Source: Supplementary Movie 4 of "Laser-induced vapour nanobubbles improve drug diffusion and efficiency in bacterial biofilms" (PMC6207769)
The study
The authors load bacterial biofilms with 70-nm cationic gold nanoparticles and fire nanosecond laser pulses at them. A particle that absorbs a pulse can heat the water around it into a very short-lived vapour bubble (typically under 1 µs). They test what this does to biofilms and to antibiotic treatment.

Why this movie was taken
It follows one place in a biofilm through repeated laser treatment (10 pulses). From its file order it is the Pseudomonas aeruginosa movie; the frames do not name the species. The biofilm was grown for 24 h on glass. Imaging is label-free dark field, single panel, greyscale: whatever scatters light looks bright, including biofilm clusters and any bubbles. The camera was synchronised with the laser (7 ns, 561 nm; 1.69 J/cm² stated for the study). The thin circle probably marks the laser spot, as in the paper's related figure. Printed labels include "t = 0" and "pulsed laser irradiation"; the frame interval is not stated. Scale bar 100 µm.

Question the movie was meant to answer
What, if anything, happens in and around the circled area with each successive laser pulse?

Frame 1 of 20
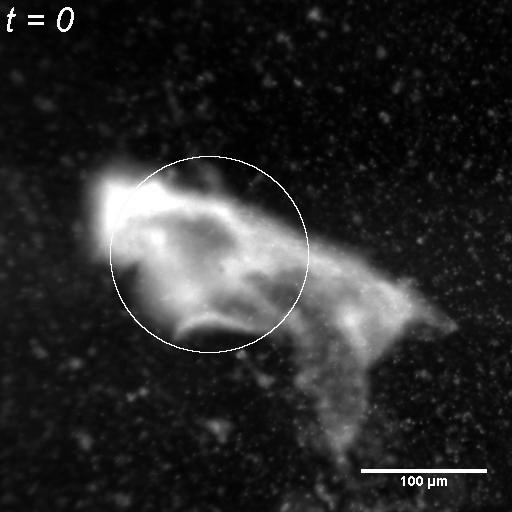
The biofilm is intact here, before any pulse. It is a community of bacteria, probably *Pseudomonas aeruginosa*, that has grown for 24 h on glass and bound itself together in a self-made matrix. In this species the matrix is known to consist of polysaccharides, extracellular DNA and proteins. That gel holds the cells to one another and to the surface, and dense packing slows the entry of some antibiotics and limits the oxygen and nutrients reaching deeper cells.

One large cluster, roughly 300 µm long, scatters light as a continuous sheet. It is brightest at one end, where the biomass is probably thickest, and it has dimmer pockets and folded or curled edges, suggesting a thin, uneven, partly lifted mat. The specks around it are probably single cells, small aggregates or loose particles; 70-nm gold cannot be told apart from them here.

Cationic gold should bind the negatively charged cell surfaces and matrix. The experiment asks whether vapour bubbles around the particles push cells apart mechanically, loosening or detaching the cluster, with little heat spread. The presumed laser spot, about 160 µm across, covers much of the thick end but leaves the tapering arms outside, so they offer an unexposed comparison within the same cluster. No bubbles or disruption are evident yet.

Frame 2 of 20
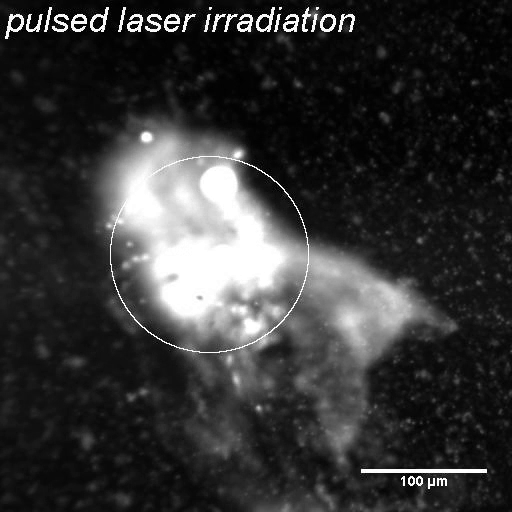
The laser has triggered vapour formation in the exposed biofilm, and the mat there is being torn apart. Within the circle, the continuous sheet has given way to intensely scattering, rounded bodies, one about 30 µm across, with smaller round spots around them. These are probably bubbles, which form where gold is bound densely. A bubble on a single particle should be far smaller and gone in under 1 µs, so the large ones probably reflect many merging, or longer-lived residual gas.

Bubble expansion probably strains the matrix beyond what it can hold. The curled lower edge has disappeared, the thick end has lost its compact shape even just outside the circle, and hazy material now lies tens of micrometres beyond it on two sides, consistent with ejected cells and matrix. The tapering arms keep their shape and place, so the damage is local. Saturation hides how much biomass remains beneath the bubbles, and scattering cannot show whether cells died.

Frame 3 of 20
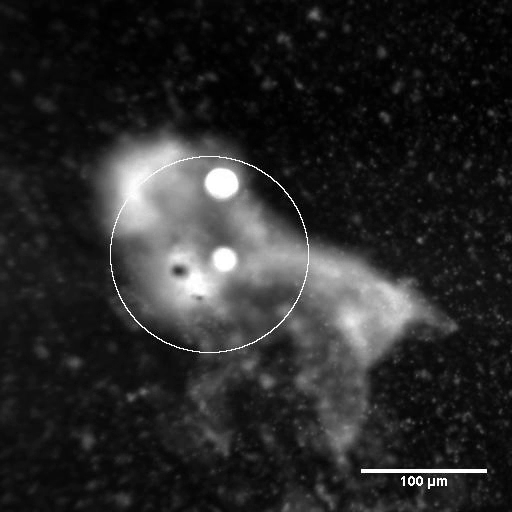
Most of the vapour has collapsed, and the exposed biofilm is left loosened but not removed. The saturated mass has gone, as have the small round spots, so much of that scattering probably came from short-lived bubbles. Two smooth, round bodies remain, about 27 and 18 µm across. The larger was already there during irradiation and has shrunk only slightly, so it is probably residual gas: in gold-heated water, bubbles that take in dissolved air can last for minutes, whereas pure vapour would condense at once (PMC4685194).

Beneath the lost glare, the mat is now a diffuse, uneven haze with a dense clump next to the smaller bubble and another straddling the circle's edge. This suggests a matrix that is swollen, lifted or partly dispersed, although defocus could add to the blur. Dark spots in the first clump may be gaps or optical shadows. A faint, frayed strand now reaches up to about 80 µm below the circle, where the glass was nearly bare before the pulse, so it is probably ejected matrix that has stayed there. The tapering arms remain unchanged.

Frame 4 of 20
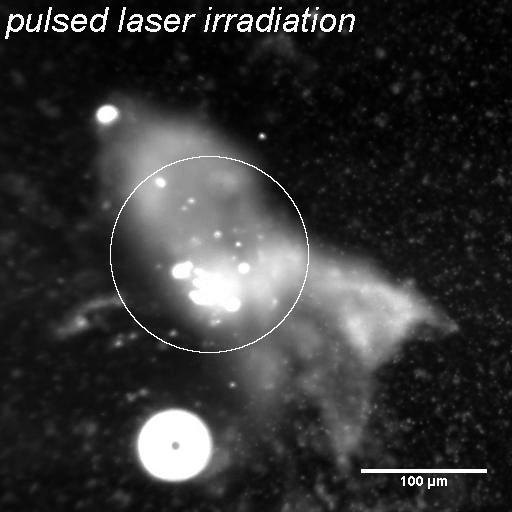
A further pulse has formed vapour again, now mostly in the dense clump that survived the first round. A saturated cluster of merging bubbles fills that clump, including the site of one former dark spot, while the hazy upper half of the spot holds only small scattered bubbles. Probably the compact remnant still carries the most gold, whereas the loosened biofilm has too little, or too widely spaced, for bubbles to merge.

The two residual bubbles have left their places. A gas body about 57 µm across now sits wholly outside the spot; merging those two would give only about 30 µm, so it needs extra gas. Flow probably carried it there, because in a flat dish buoyancy would lift it off the glass rather than move it sideways.

The clump at the spot's edge has spread into smoother haze reaching farther outward, the ejected strand below has gone, and a curved strip lies newly beside the spot, probably torn mat. The outer parts of the tapering arms still hold, so that matrix remains anchored.

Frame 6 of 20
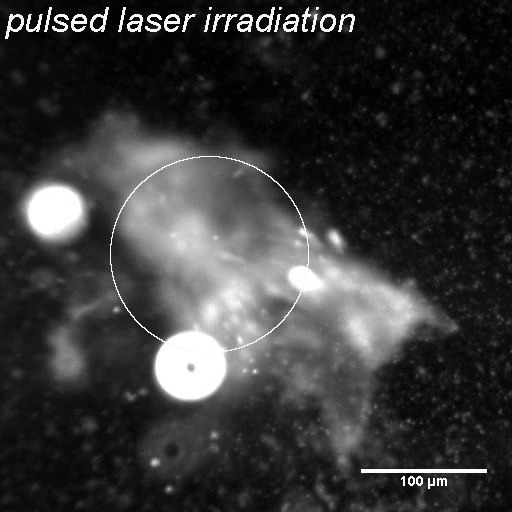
Renewed irradiation is now stirring the loosened biofilm more than filling it with vapour. No saturated bubble cluster fills the spot, either because dispersed gold no longer lets bubbles merge or because the exposure caught mostly the aftermath. Between pulses that clump had relaxed to smooth haze; it is now granular and drawn into streaks, probably cells and matrix fragments moving during the exposure.

The large gas body, still about 55 µm across, has jumped nearly 70 µm to the spot's rim, leaving a faint image at its old site. So it probably moved within this exposure, perhaps with fluid drawn inward after bubble collapse. It had shrunk only slightly since the last pulse, as persistent gas would. A second gas body, about 40 µm, has appeared outside the spot on the side away from the arms, and a smaller, elongated one at the arms' base.

Above the spot, the haze has changed outline, and the torn strip beside it has bent, so that matrix is loosely held. The outer arms remain anchored, and much biomass stays in place.

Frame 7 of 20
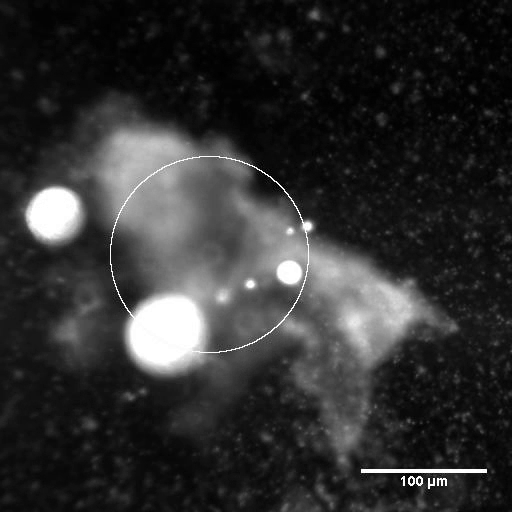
Between pulses the spot has quieted, and the loosened biofilm has been redistributed. The lower clump's bright grains and streaks are gone, leaving a darker area against the inner edge of the anchored arms. Since the grains vanished with the pulse, many were probably short-lived bubbles rather than the moving cells and fragments I favoured. The darkening goes further, though, suggesting that biomass there was thinned or moved out of focus.

The haze beyond the spot's upper left rim dimmed and blurred with the pulse and has now regained most of its earlier brightness, as it also did after the pulse before. So part of its change is a transient displacement or blur, perhaps the elastic recoil of a lifted flap. It also covers more area than before the pulse, so some matrix has probably been carried there.

Gas persists: the large body is still about 60 µm across and has shifted roughly 35 µm farther along the rim, while the smaller outside body has barely changed. The elongated body at the arms' base is now round, about 20 µm wide, as surface tension would make it. The torn strip has blurred and dispersed, but the outer arms hold, so lasting disruption still centres on the exposed region and its loosened margins.

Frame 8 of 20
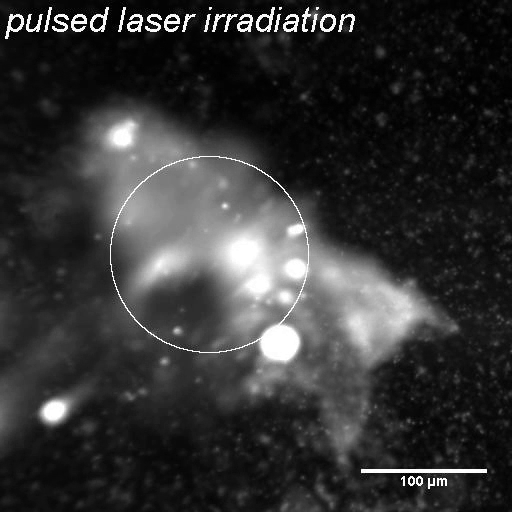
Another pulse has formed vapour and thrown loosened biofilm well beyond the spot. A hazy, streaked plume now spreads away from the side opposite the arms, more than 100 µm past the rim to the edge of the field, where scattering has roughly tripled over ground that was nearly bare. It probably carries dispersed cells and matrix, perhaps with fine bubbles. A 20 µm gas body lies in the same region, its tail pointing back toward the spot, so the strongest flow here is outward; the inward flow I proposed earlier is not the whole story.

New bubbles, the largest about 25 µm across, cluster beside the base of the anchored arms, probably because denser matrix there still holds gold. Next to them is a dark hollow about 55 µm wide, bordered by a bright, smeared ridge. Just over half of it lies where the largest gas body sat a moment ago, so that gas may have displaced the biofilm and left a gap when it moved, with flow then pressing biomass into the ridge; an optical shadow could contribute.

Both large gas bodies have left their places. The 20 µm body and a 32 µm one at the rim beside the arms hold too little gas to account for them, so the rest probably left the field, dissolved or dispersed. The possible flap has lost its compact outline and now carries a bright body, probably gas. The outer arms and specks on the glass have not visibly moved.

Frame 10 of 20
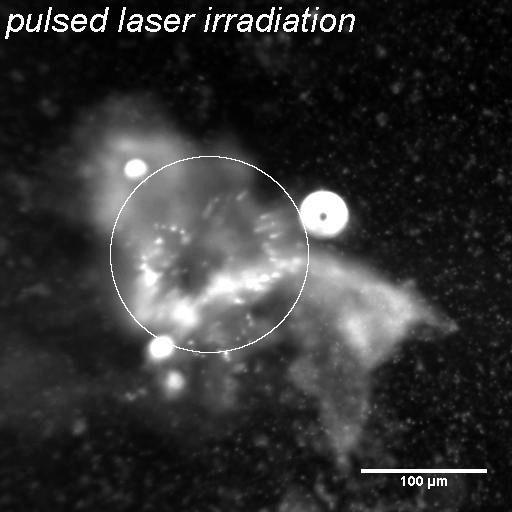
Another pulse has formed many small bubbles instead of a few large ones, and flow has again rearranged the loosened biofilm. Bright grains, probably bubbles, stud a band running from the base of the anchored arms across the lower part of the spot, perhaps because compacted matrix there still holds gold. Elsewhere, short streaks point roughly toward a dark central pocket, suggesting radial flow, though one exposure cannot show whether it runs inward or outward.

Between pulses the hollow had already shrunk and shifted, and the bright band now crosses its former area, so it was not a lasting clearing. The haze thrown far from the spot by the last pulse did remain between pulses, thinner but well above the earlier background, so some loosened biomass has been dispersed rather than just shaken.

Gas at the lower rim persisted between pulses, but now a 38 µm body sits just outside the upper rim near the arms' base. Merging of the earlier gas bodies could supply most of that volume. The body on the possible flap has moved about 20 µm toward the spot, so gas is not simply driven outward. The outer arms still hold.

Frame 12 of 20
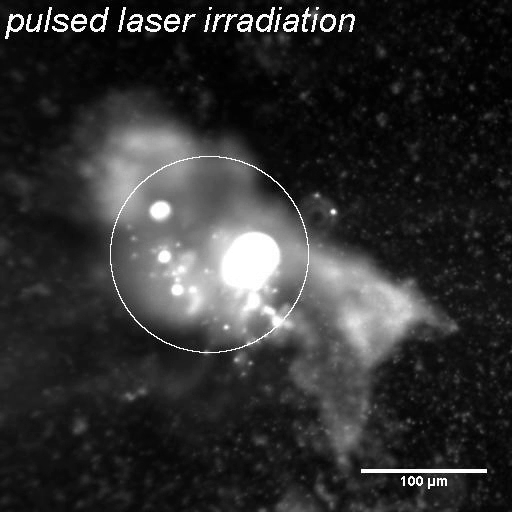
The pulse has drawn gas inward. The 38 µm gas body near the arms' base and the smaller one on the possible flap barely moved between pulses. With this pulse, a large body appears about 65 µm away, nearly 60 µm closer to the spot's centre, and one resembling the flap body lies about 40 µm inward. A faint ring remains at the larger body's old site, so it probably moved within the exposure. Inward flow, plausibly after bubble collapse, therefore occurs in some pulses. The larger body is elongated and needs extra gas from merging or fresh bubbles, unless glare exaggerates it.

The grains studding the band mostly vanished between pulses, supporting short-lived bubbles. New small bubbles appear near the arms' base, so vapour still forms there. Haze now covers the dark pocket, but that part of the spot also brightened in earlier pulse frames and darkened again between them. So brief vapour at other depths or short-lived displacement is more likely than a lasting return of loosened matrix. The far haze thinned further but has not cleared, and the outer arms still hold.

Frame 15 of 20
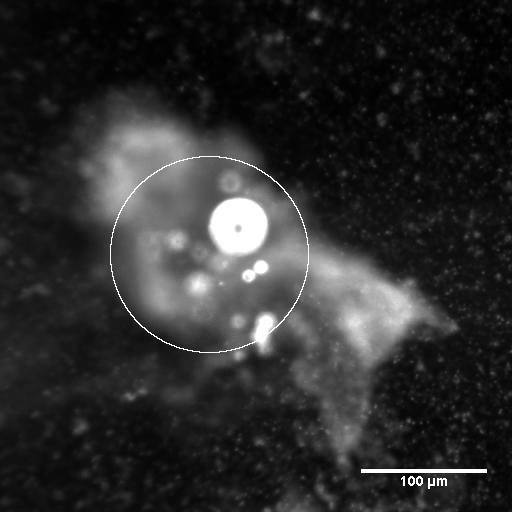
Two gas bodies have probably merged in the latest pulse, while the surrounding biofilm changed little. Once the previous pulse's glare faded, its elongated body proved to be two touching spheres, about 40 and 32 µm across. The new pulse left one sphere of about 47 µm, roughly 30 µm from where the larger one had been, close to their combined volume, so little new gas is needed. It moved toward the spot's upper rim rather than its centre, so flow direction varies with each pulse.

The fine bubbles between the centre and the arms' base flashed up and mostly vanished again, so vapour still forms there. The gas body that had come from the flap is gone. Faint rings are probably out-of-focus bubbles at other depths.

The dark pocket reopened between pulses, so the haze that covered it was transient. The glow around an isolated gas body fades within about 15 µm, too short to explain all of it, which leaves brief vapour or briefly displaced matrix. A hazy rim of biomass persists around the pocket, the possible flap is nearly unchanged, and the outer arms still hold.

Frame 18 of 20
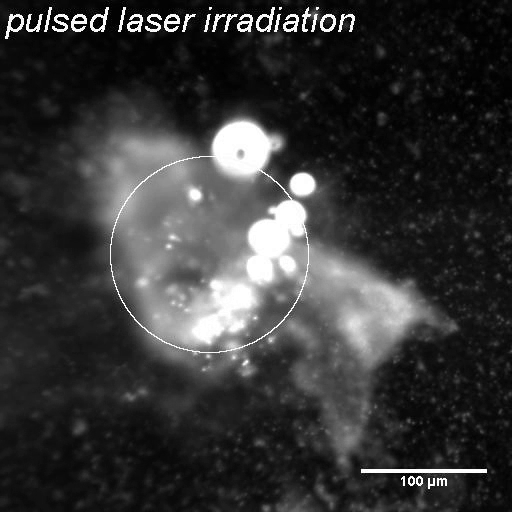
The exposed biofilm can still generate abundant vapour after many pulses. After the preceding pulse most fine bubbles vanished, leaving one large gas body and a few smaller ones near the arms' base. The latest pulse has filled the lower spot with a saturated cluster and lined the side toward the arms with rounder bodies up to about 33 µm across. This weakens my earlier idea that dispersed gold no longer lets bubbles merge; exposure timing may matter more.

The source is less obvious than it looks. On cultured cells hit with similar 7 ns pulses, gold particles fragmented after the first pulse and made bubbles only once or occasionally twice (PMC6106998). Here, clustered gold may still heat the water collectively, stirring may bring in unfired particles, or leftover gas may act as seeds.

The large gas body now sits on the upper rim, roughly 65 µm away, if it is the same one. It looks smaller (about 45 versus 52 µm), so some gas may have split off into nearby bubbles.

Loosened matrix also shifts: haze drawn into streaks by the preceding pulse had relaxed, and now spreads just past the lower rim. The possible flap is dimmer, as in earlier pulse frames, and each time it recovered. The dark pocket persists, and the outer arms still hold.

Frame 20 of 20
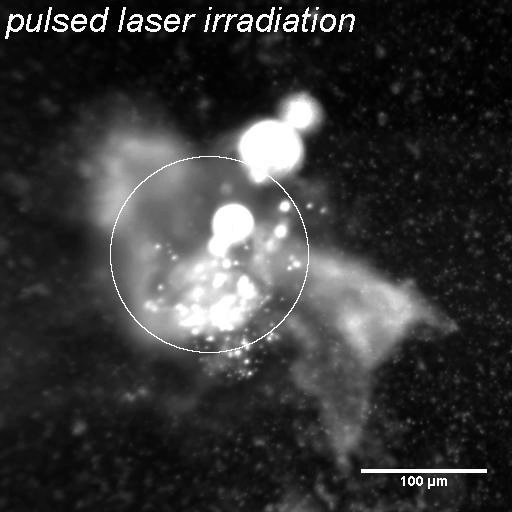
The biofilm still forms vapour at what is probably the tenth pulse. After the preceding pulse, the saturated cluster mostly vanished while the rounder bodies barely changed, which again separates brief vapour from persistent gas. Now dozens of small bubbles fill the lower spot and speckle matrix up to about 20 µm beyond its rim, where the beam's weaker edge may still fire gold. Whether this is surviving gold, fresh particles or leftover gas acting as seeds cannot be seen.

The chain of gas bodies beside the arms has broken up. A 33 µm body lies about 30 µm away and somewhat nearer the centre, probably one of that chain. The largest has moved roughly 27 µm along the upper rim and a little outward, hardly changed in size at just under 50 µm, with a smaller body now touching it.

The possible flap again regained its brightness between pulses. Bubbles now hide the dark pocket. Overall, the exposed mat is loosened and redistributed, much haze remains near the spot, and a thin haze more than 100 µm away has persisted since the fourth pulse, while the outer arms stay anchored. Dark field cannot show cell survival or antibiotic entry.

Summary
The bacteria, probably *P. aeruginosa*, live in a matrix that binds them to one another and to glass. Cationic gold should bind to both, so a pulse turns absorbed light into vapour bubbles that load the matrix mechanically. Frame interval is not stated; the printed labels mark every even frame, from 2 to 20, as irradiated, giving ten pulses.

The cluster starts as a compact mat (frame 1). The first pulse does the largest structural damage: the thick end loses its shape (frame 2) and remains diffuse haze, with a strand of ejected matrix below the spot (frame 3). Pulses two to four move the loosened material farther. The fourth throws a plume more than 100 µm past the rim (frame 8), and part of it persists to the end. Later pulses mainly stir what remains and repeatedly form bubbles (frames 10–20). Some gas outlasts the pulses, merging or jumping tens of micrometres, inward at frames 6 and 12 but in other directions elsewhere. The outer arms stay anchored throughout.

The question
The movie answers partly. All ten pulse frames show bubbles or moving gas. Comparing quiet frames outside the spot, with bubbles left out, the pattern of biomass correlates only 0.41 across the first pulse, 0.81–0.87 across the next three and at least 0.97 across pulses five to nine. So most lasting rearrangement around the spot comes early. Inside the circle, bubbles keep hiding and stirring the biofilm, so late change there is less certain. No quiet frame follows the tenth pulse. The companion movie of a second species, *Staphylococcus aureus*, behaves similarly: its first pulse changes the cluster most, and after about three pulses little more changes.

Disruption starts in the circle, but dispersed material travels farther; the arm tips move by less than 2 µm. The movie does not establish how much biomass detached, because glare and defocus obscure it. It lacks a gold-free control and cannot show killing or antibiotic entry. In related work, bubbles from graphene dots altered *P. aeruginosa* clusters without lowering viability (PMC6571820).

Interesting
1. Much loosened matrix stays near the spot while a smaller part is dispersed, and the arms hold. A flap beyond the rim repeatedly dims with a pulse and recovers (frames 3–7 most clearly). Residual polymer may tether it and recoil; RNA–DNA fibres are known to give this species' biofilms viscoelasticity (PMC10682433). The recovery is fairly certain; elastic recoil is a guess, as blur could contribute. Fast confocal imaging of stained cells and matrix, with nuclease or matrix mutants, would test it.

2. Gas bodies up to about 60 µm persist between pulses (frames 4–7). Their moving surfaces could strip or collect bacteria: a long air bubble passing over young *P. aeruginosa* biofilms removes cells or opens holes, depending on biofilm age (PMC5460265). In frame 8 a hollow overlaps the site a gas body had just left. Persistence is clear; an effect on cells is speculative. Compare degassed with air-saturated medium while tracking fluorescent bacteria.

3. Fine bubbles recur in the lower spot and near the arms' base, and are most numerous at frame 20. That is surprising, because on cultured cells gold particles made bubbles only once or occasionally twice before fragmenting (PMC6106998). Clustered gold, fresh particles carried in by flow, or leftover gas seeds could explain it. Recurrence is fairly certain; the cause is not. Electron microscopy and mapping of gold before and after each pulse, plus degassed medium, would separate these.

